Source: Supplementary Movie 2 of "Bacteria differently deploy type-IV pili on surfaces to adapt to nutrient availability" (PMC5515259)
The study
The authors track thousands of Pseudomonas aeruginosa cells on surfaces in flow cells under different nutrient conditions, and sort their pili-driven surface motility into types from measured trajectories.

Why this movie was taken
It is a single-cell example of one motility type. The cells are a flagella-deficient mutant (ΔfliM), so type-IV pili are the appendages available for movement. Top left: brightfield micrograph of cells on glass, no fluorescent marker; the yellow line is the trajectory of the leading pole of the tracked cell. The other three panels are plots that fill in with time: velocity of the leading pole along the body axis (V||,lead, top right), velocity perpendicular to it (V⟂,lead, bottom left), both in µm/s, and tilt angle of the body relative to the surface in degrees (bottom right). Plot axes run from 0 to 2000 s; 400 frames, so about 5 s per frame if evenly spaced. No scale bar is visible. The medium for this movie is not stated.

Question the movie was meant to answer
How do the position, leading-pole velocity and body tilt of this cell behave over time on the surface?

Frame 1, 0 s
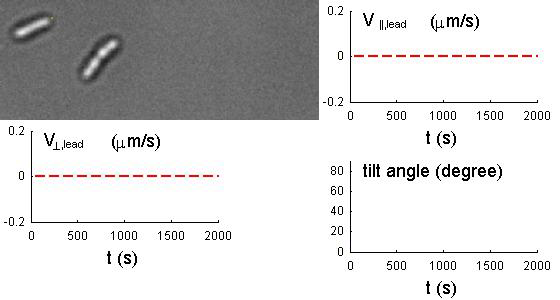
Two rod-shaped *P. aeruginosa* cells have settled on glass. Because ΔfliM removes a rotor (switch-complex) protein needed to build a flagellum, neither cell can swim or spin on one, which leaves type-IV pili to power movement. From other work, these pilin filaments extend mostly from the cell poles, stick to the surface and are pulled back in by the retraction ATPases PilT and PilU, dragging the body along in twitching motility. A pull in line with the body gives crawling. Pili pulling off-axis swing the pole sideways, and a rod held by one pole can stand up and walk. Parallel velocity, perpendicular velocity and tilt of the leading pole should therefore tell these modes apart.

At the start, both cells appear as elongated rods, so they are lying roughly flat along the glass, although no tilt value has been plotted yet. The trajectory begins as a mere dot at one pole of the smaller cell, the pole facing its neighbour, which marks it as the leading one; no motion can be judged yet. The neighbour is longer, slightly bent and pinched at midcell, so it is probably close to dividing. The pili themselves are too thin to resolve here, so their action must be inferred from how the body moves.

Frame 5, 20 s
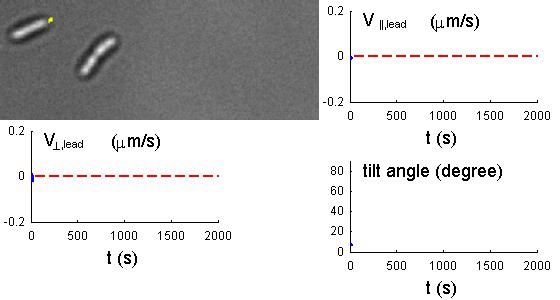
The tracked cell stays attached nearly parallel to the glass and makes no clear pili-driven advance over these 20 s. Its first tilt values, about 8°, support the earlier reading that it lies almost flat, with most of its length probably close to the surface, and its trajectory remains a small cluster at the leading pole.

Instead the body slips back slightly, by under a tenth of its length, mostly between 10 and 20 s, and the leading pole steps aside as perpendicular velocity dips to about -0.02 or -0.03 µm/s. The neighbour shifts by a similar amount. Part of that shift is in the same direction, which shared stage drift could explain, but crosswise the two cells move opposite ways, so at least one of them is moving by itself. A weak off-axis pilus pull or a tether giving way could do this; so could thermal jostling of a loosely held rod.

A nearly resting rod fits several states: pili not engaged, pili pulling against one another, or adhesion along the body outweighing their pull. These frames cannot separate them. The neighbour keeps its midcell pinch without separating.

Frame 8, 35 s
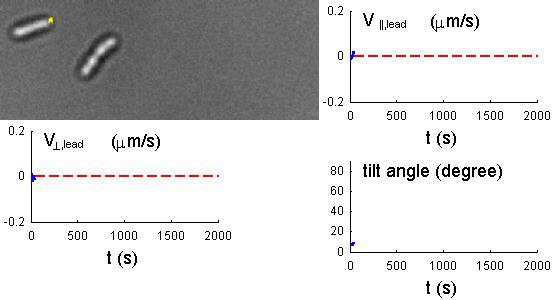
The tracked cell makes its first distinct turn: between 30 and 35 s its trailing pole swings sideways by about 0.15 µm, turning the body by several degrees, while its leading pole edges slightly forward. The neighbour holds still during the turn, so shared stage drift cannot explain it.

For this step the cell pivots near its leading pole, so the rear is not rigidly fixed. A trailing-pole pilus retracting off-axis could swing it, as could the release of a rear tether, or flow and thermal jostling of a loosely attached rear. One step cannot tell these apart, or show whether the front is held any more firmly than the rear. It does make firm adhesion along the whole body less likely.

Parallel velocity reaches only about +0.02 µm/s and the trajectory remains a small cluster, so this is not yet sustained crawling. Tilt stays near 8–9°, its slight rise too small to count as standing up. The neighbour shows no visible progress in division.

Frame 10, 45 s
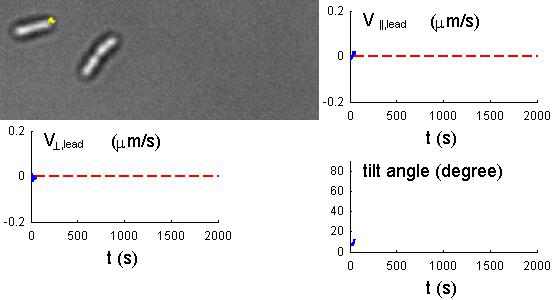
The tracked cell keeps turning in the same sense and inches forward, but now the other end does the moving. From 35 to 40 s the rear finishes its small step; between 40 and 45 s the trailing pole stays still while the leading pole steps aside and slightly forward, rotating the body by about another 3°. The neighbour barely moves, so the tracked cell itself turned. The pivot has therefore switched ends within 15 s, which suggests that both poles are held loosely and can give way in turn, rather than one pole acting as a fixed anchor.

Parallel velocity remains slightly positive, about +0.02 µm/s, and perpendicular velocity is close to zero. A leading-pole pilus retracting almost in line with the body would fit. In other work single pili retract at roughly 0.5–1 µm/s, so this creep would suggest brief pulls, opposing pili or adhesive drag; flow or thermal motion could still contribute to the turn.

Tilt rises from about 9° to 12°, perhaps the first slight lifting of one end. However, near-flat angles change a rod's projected length very little, so this is not evidence of standing up. The neighbour remains pinched but undivided.

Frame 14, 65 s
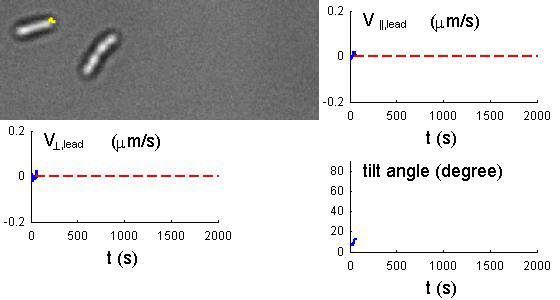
The tracked cell pauses again, held close to the glass, with no new pivot or sustained advance over these 20 s. Perpendicular velocity makes one brief excursion to about +0.02 µm/s near 50 s, opposite to the earlier sideways nudge, but the leading pole gains almost no ground. A short off-axis pilus pull that then slips or is balanced by another could do this. So could a loosely held pole jostling around its anchor, and tracking error is comparable to so small a step.

Tilt levels off near 13° instead of climbing on, which weakens the idea that one end was beginning to lift; the cell still lies almost flat. The small moves followed by rest fit a rod whose adhesion and opposing pili mostly cancel any pull, though pili that are simply not engaged would look the same.

The neighbour's upper half appears to swing slightly between 50 and 55 s, perhaps a minor pivot of its own, and it remains undivided.

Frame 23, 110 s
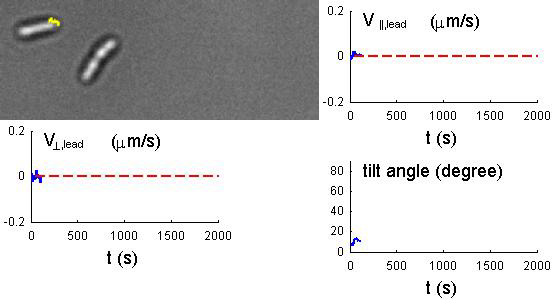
The tracked cell creeps forward again in small steps, still lying almost flat. Its trajectory lengthens by only a small fraction of a body length, ahead of the leading pole and then to one side, and the trailing pole follows a little. Parallel velocity stays barely above zero, while perpendicular velocity dips to about -0.03 µm/s near 100 s, so the pole ends with a brief sideways step. Leading-pole pili pulling weakly forward, followed by an off-axis pull or the release of an opposing tether, could produce this sequence. Flow or passive slippage of a loosely held pole remains possible.

Tilt falls from about 13° to 11°, further weakening the idea of a lifting end. The neighbour also shifts gradually, mostly between 70 and 90 s and in a different direction from the tracked cell's advance. Shared drift therefore cannot explain both movements, and the neighbour's attachment is probably not rigid either. It remains pinched but undivided.

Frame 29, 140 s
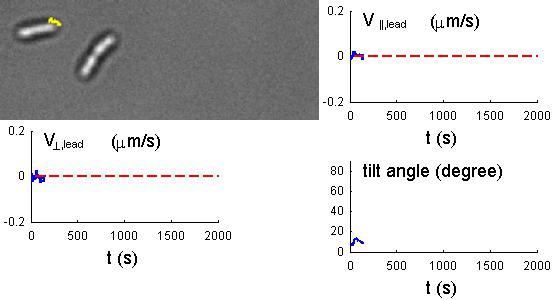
The tracked cell slips sideways as a whole, with no net forward crawl. Perpendicular velocity dips to about -0.02 µm/s around 130 s and again near 140 s, while parallel velocity dips just below zero for the first time since the early creep. The leading and trailing poles shift aside by similar small amounts, each under a tenth of a body length, so the cell slides broadside rather than pivoting about one fixed end. Off-axis pilus pulls at both ends, or the release of a tether that lets the body relax, could do this, but the steps are close to tracking error.

Tilt slides from about 11° to 9°, back near its starting value, so the earlier rise led to no lifting.

The neighbour shifts a fraction of its width, mainly between 120 and 135 s, and in a different direction from the tracked cell. Its own pili or loose adhesion, rather than shared drift, probably account for this. It remains pinched but undivided.

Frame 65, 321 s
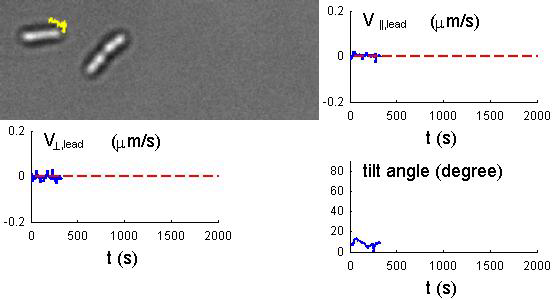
The tracked cell inches toward its neighbour's side and then slips sideways, still nearly flat after three more minutes. Its leading pole gains only about a tenth of a body length along its axis. Up to about 260 s it advances in small steps, with brief perpendicular excursions to about +0.02 to +0.03 µm/s near 170 and 230 s. Around 260–275 s both ends shift aside, the front more, and the whole body slips back by about a twentieth of its length, as both velocities dip to about -0.03 µm/s together. A front tether letting go while another pilus pulls off-axis would explain this simultaneous slip and recoil, though flow acting on a loosely held cell could too.

Tilt drifts down to about 5°, then recovers to about 9°. A single drop to zero near 255 s is probably a length-fitting error, since near-flat angles are poorly resolved.

The neighbour swings back and forth through roughly 10° but ends only about 5° from where it began, and displaced, so its hold on the glass is also yielding. Its steps do not track those of the other cell, which argues against shared drift. It remains pinched and undivided.

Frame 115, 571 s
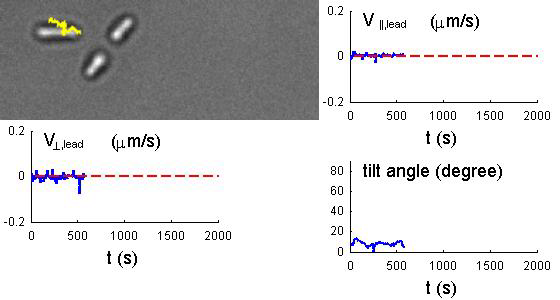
The tracked cell begins a slow net crawl, dragging its whole body forward along its long axis while staying almost flat. It gains roughly a third to a half of a body length in 250 s, mostly after about 400 s. The neighbour does not shift by the same amount or direction, so shared drift cannot explain it all. Parallel velocity stays barely above zero, so leading-pole pili probably pull weakly against adhesion, although passive slippage remains possible.

Around 520 s perpendicular velocity spikes to about -0.07 µm/s, the largest so far, without a matching forward burst. The body does turn by about 5° at that moment, its rear swinging one way and its front slightly the other, but the leading pole itself steps less than the spike implies. Release of one tensed pilus while others pull would fit such a turn. Tilt rises to about 11°, then falls to about 5°, so the cell is not standing up.

The neighbour finally divides: its halves still touch at 536 s, start to slide apart from about 541 s and are clearly separate by 556 s. The daughter farther ahead of the old pinch on the lower side moves about twice as far as its sister by 571 s. Septal splitting frees them; pili or relaxing tension may pull them apart.

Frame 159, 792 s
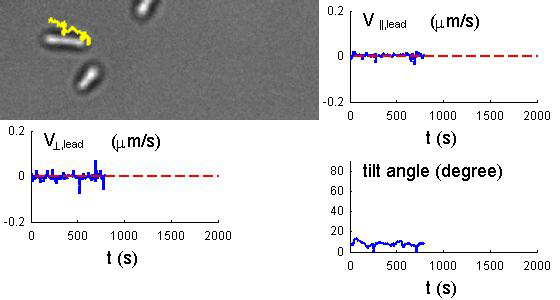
The tracked cell's forward crawl gives way to backing and sideways pivoting, still nearly flat. Parallel velocity dips near 650 s and again, to about -0.03 µm/s, near 690 s; in the second dip the whole body backs by about 0.2 µm. The lower daughter drifts the same way during the first part, but the upper daughter moves the opposite way and the lower one reverses while the tracked cell backs, so shared drift is not the cause. Perpendicular velocity jumps to +0.07 µm/s near 690 s, as the leading pole hooks aside and returns, and to about -0.06 near 780 s. With this later jump the leading pole swings toward the lower daughter while the rear stays put, turning the body by about 8°. At about 716–731 s the opposite happens: the rear swings back while the front stays. Pili at both poles alternately pulling and letting go probably cause these short snaps, although the filaments remain unseen. Tilt stays around 7–9°; its brief zero near 710 s is probably another fitting error.

The upper daughter travels roughly its own length along its axis, away from its sister, fastest after 717 s, while the lower one mostly settles after 682 s. Pili probably power this crawl, suggesting that the tracked cell's slowness reflects balanced pulls or stronger adhesion rather than conditions that block twitching.

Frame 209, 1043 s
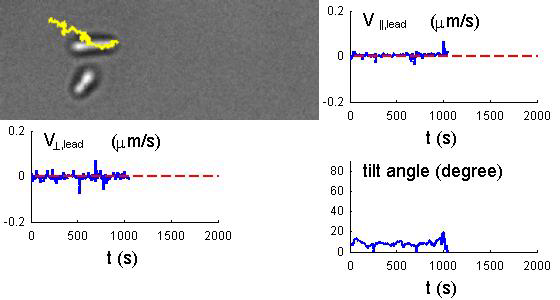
The tracked cell now switches from sideways snapping to its most sustained forward crawl so far. It rests until about 832 s, apart from one brief recoil near 807 s that it recovers within seconds, then advances roughly half to two-thirds of a body length, curving its path as the body gradually rotates. The lower daughter pivots briefly around 850–880 s and ends displaced slightly the opposite way, so drift cannot explain this. Perpendicular velocity stays within about ±0.02–0.03 µm/s, suggesting leading-pole pili now pull more consistently along the axis, with less side-to-side opposition. The net speed, about 0.007 µm/s, remains far below known pilus retraction rates, so adhesion or opposing tethers probably still hold it back.

Near 1000 s parallel velocity spikes to about +0.06 µm/s as tilt climbs to about 20°, then tilt falls toward zero. The leading pole makes no matching forward jump; the body instead shifts aside and slightly back between 1002 and 1007 s. The spike is therefore not a fast pull. One end may have lifted slightly and dropped, but a small error in the fitted length would read the same way. The cell does not stand up.

The upper daughter leaves the field by 877 s, continuing away from its sister.

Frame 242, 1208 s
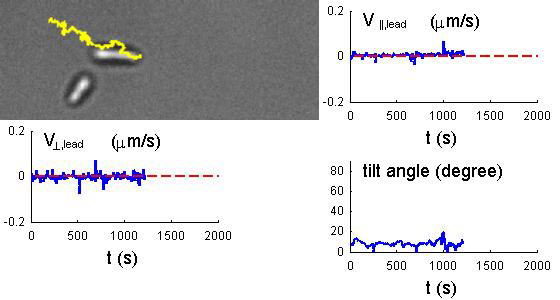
The tracked cell keeps crawling in short pulls, interrupted by a two-step pivot in which first the front and then the rear swings. It inches forward until about 1090 s. By 1098 s its leading pole has hooked sideways, toward the lower daughter's side, and slipped back by nearly 0.2 µm, while the rear stays in place. Between about 1102 and 1132 s the rear follows, swinging about 0.5 µm to the same side and turning the body back by roughly 10°, until its trailing half comes close beside the lower daughter. From about 1140 s the whole body advances again, trailing pole included, for a net gain of about half a body length.

Parallel velocity stays only slightly positive, while perpendicular velocity briefly dips to about -0.04 µm/s near 1160 s and returns to about +0.03 near 1200 s. Front and rear yielding in turn suggests that both ends are attached and that tethers or pili at each can pull off-axis or let go. Adhesion still seems to slow each pull.

The lower daughter edges the opposite way, away from the tracked cell, which again argues against shared drift and makes flow alone an unlikely cause; a push on close approach cannot be excluded. Tilt recovers from its zero, dips to about 3–5° near 1130 s, and returns to about 10°, so the cell does not stand up.

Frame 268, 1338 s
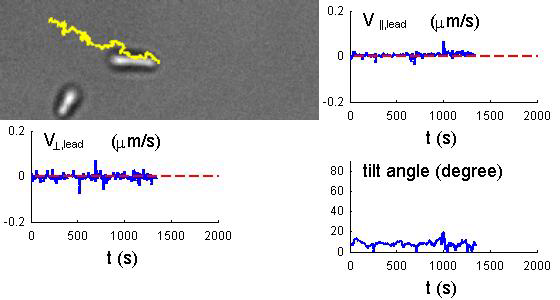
The tracked cell keeps crawling, steadily and without another stall. Its whole body, trailing pole included, moves forward by about a third of a body length in 130 s. Assuming a typical rod 2–3 µm long, that averages under 0.01 µm/s, roughly a hundredfold slower than known pilus retraction. Leading-pole pili therefore probably pull intermittently against adhesion or opposing tethers, and parallel velocity stays barely above zero.

The leading pole veers slightly aside by 1273 s, then swings back as perpendicular velocity dips to about -0.04 µm/s near 1290 s. An off-axis pull or a tether release could correct the heading in this way. Tilt drops to near zero around 1250 s and dips again near 1300 s, recovering to about 8° each time. These are probably fitting errors, and the cell stays flat.

The lower daughter now crawls too, gaining roughly half its length away from the tracked cell, largely along its own axis. Drift may add to the sideways shift both share late on, but their opposite advances point to independent pili-driven motion.

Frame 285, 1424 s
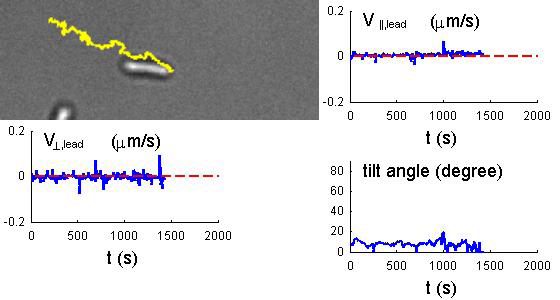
The tracked cell keeps crawling forward while its rear snaps sideways, showing again that it pivots near an anchored leading pole. Its body gains about a third of a length. Between 1368 and 1383 s the trailing pole swings several degrees toward the lower daughter while the leading pole hardly moves; by 1409 s the leading pole has veered to that side too, and the body turns back to its former slant.

Perpendicular velocity spikes to about +0.09 µm/s near 1375 s, the largest so far, then reaches about -0.05. The leading pole's path shows no matching jump, so axis reassignment or a brief excursion may exaggerate the spike. Release of a rear tether, or a trailing-pole pilus pulling off-axis, probably caused the swing, with leading-pole pulls then restoring the heading. Parallel velocity stays barely positive, so tethers or adhesion still limit the crawl.

Tilt repeatedly falls to zero and ends there, consistent with a flat cell. The lower daughter crawls partly out of the field; shared drift may add to the sideways shift, but their long-axis advances still diverge.

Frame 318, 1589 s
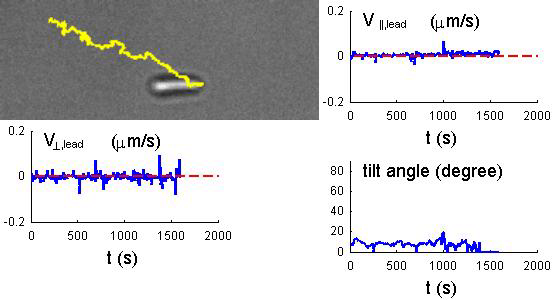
The tracked cell keeps crawling but also slides broadside onto a new line, its whole body moving roughly two-thirds of a length. Between 1479 and 1504 s its trailing pole swings sideways and the body rotates several degrees. From about 1504 to 1534 s both poles then shift aside together, by about 0.4 µm, while the body keeps its angle and hardly advances; the cell resumes moving nearly along its axis by 1589 s. Because the two ends move equally, the cell is not pivoting about one anchor here. Off-axis pulls at both poles, or several tethers yielding together, could drag it sideways, with leading-pole pili then pulling along the new axis. A sideways push by flow is also possible.

Perpendicular velocity spikes to about -0.08 µm/s near 1545 s and +0.07 near 1585 s. The second coincides with a small swing of the rear and has no matching jump in the leading pole's path, so tracking may exaggerate it. Parallel velocity stays slightly positive, implying slow, adhesion-limited crawling.

Tilt now stays at zero throughout, which isolated fitting errors no longer explain well. The cell is probably flat, or has grown to its reference length, pinning the estimate at zero.

The lower daughter leaves the field by 1504 s, still diverging along the glass; afterward there is no neighbour to check for drift.

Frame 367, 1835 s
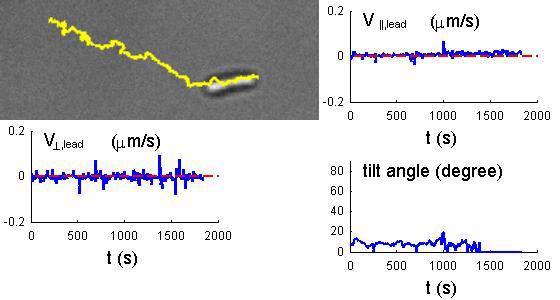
The tracked cell now makes its fastest sustained run, crawling a little over one body length along its own axis in 246 s. By 1640 s its body has turned by more than 10°, as the trailing pole swings one way and the leading pole edges the other. The leading pole sidesteps around 1645–1660 s, when perpendicular velocity dips to about -0.05 µm/s, then its path runs nearly straight.

The rear is less steady: near 1670, 1720 and 1785 s it flicks sideways by roughly 0.2 µm while the leading pole hardly leaves its line. The front therefore now sets the course and the trailing end is dragged behind, catching and letting go, as expected if it is still attached.

The path bends to match the new body axis, which favours leading-pole pili over drift in a fixed direction, although no neighbour remains as a check. Forward progress is even, near 0.013 µm/s, so many small pulls probably add up against steady adhesive drag.

Tilt stays at zero. The cell lies flat and never stands up, but a length estimate capped by growth could still hide small tilts.

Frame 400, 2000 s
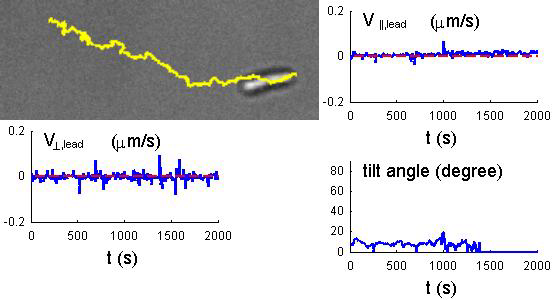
The tracked cell keeps crawling to the end, its whole body gaining about two-thirds of a length in 165 s, again near 0.012 µm/s. Leading-pole pili probably still pull in small steps against adhesive drag, as parallel velocity stays slightly positive. The leading pole slips aside between about 1865 and 1915 s, with perpendicular velocity dipping to about -0.04 near 1900 s. From about 1940 to 1965 s the rear swings out as the front edges back, turning the body nearly 10°; by 1979 s the rear has snapped back by about 0.2 µm. Off-axis pulls or tether releases at either end could do this.

Over the full record the cell covers roughly four to five of its final body lengths, always led by the same pole, moving from jostling at both ends to persistent crawling with a trailing rear. A steady pilus-pulling pole would explain this, though the filaments were never seen. In the study's companion movie a pilus-less ΔfliCΔpilA cell stays in place for 1500 s, so flow and thermal motion alone are unlikely to drive such a crawl. Tilt stays at zero, perhaps pinned there by growth, but the elongated outline confirms that the cell never stands up to walk.

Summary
Without a flagellum, this *P. aeruginosa* cell probably moves by extending, attaching and retracting type-IV pili against adhesion to the glass; the pili themselves are never resolved. The authors class it as a bipolar-attached crawler, and the motion fits: for roughly the first 400 s the cell mostly jostles, with now the front and now the rear sidestepping while the other end stays, so neither pole is a fixed anchor. A weak forward crawl follows, interrupted at about 650–790 s by backing and sideways snaps. From about 832 s the body advances more persistently, with pauses, turns and one broadside slide near 1504–1534 s. After about 1590 s it runs at roughly 0.012 µm/s, about five times its pace in the first 600 s, the front holding its line while the rear is dragged and flicks from side to side. The same pole leads throughout, covering a net four to five final body lengths. Off-axis pulls or tether releases at either end probably cause the turns, and more consistent leading-pole pulls the later crawl. Meanwhile the neighbour divides at about 541–556 s and its daughters crawl away in different directions; their steps do not match those of the tracked cell, which argues against shared drift. In a companion movie a cell lacking pili as well as a flagellum (ΔfliCΔpilA) stays in place for 1500 s, so flow alone is an unlikely cause.

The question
The movie answers it clearly for position and velocity, and partly for tilt. The leading pole follows a jagged but persistent path, slow at first (0–571 s) and faster later (1338–2000 s). Parallel velocity stays near zero, becoming slightly but steadily positive, with one spike to about +0.06 µm/s near 1000 s that the path does not match. Perpendicular velocity fluctuates around zero, with brief spikes up to about ±0.09 µm/s; several coincide with body turns of 4–6° in which the leading pole itself moves less than the spike implies. None clearly exceeds the 0.09 µm/s used to define slingshots in related work (PMC4263163). Tilt stays mostly at 5–13°, peaks near 20° at about 1000 s, and reads zero from about 1400 s. The companion unipolar-attached crawler instead tilts at about 30° and moves at about 0.05 µm/s. Lying flat with both ends held therefore goes with slow movement in this pair of examples. Exact small angles are unreliable, and the pilus mechanism remains inferred.

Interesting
1. The tracked cell elongates by about 25–35% without dividing, and its tilt reading settles at zero late in the movie. Growth may have exceeded the reference length used to compute tilt. Elongation is fairly certain, the explanation moderately so. Recomputing tilt with a growing reference length, or imaging height by interference microscopy, would test it.

2. The sisters diverge after division: the upper one crawls off promptly, while the lower one mostly settles before crawling later. Unequal inheritance of a c-di-GMP phosphodiesterase is known at division in this species, where it was linked to flagellar motility (PMC3861689); whether it affects pili here is a guess, and one pair is weak evidence. Many pairs carrying a c-di-GMP reporter would test it.

3. The tracked cell speeds up while keeping one leading pole, and its turning shifts from both ends to mostly the rear. Pili may become better polarised toward the front, or rear adhesion may weaken; I am confident in the speeding up, not its cause. FimX, a c-di-GMP-binding protein needed for pilus assembly, localises to the leading pole of moving cells (PMC5595344). Following FimX or labelled pili at both poles through such a speed-up, with flow stopped or reversed, would separate these.

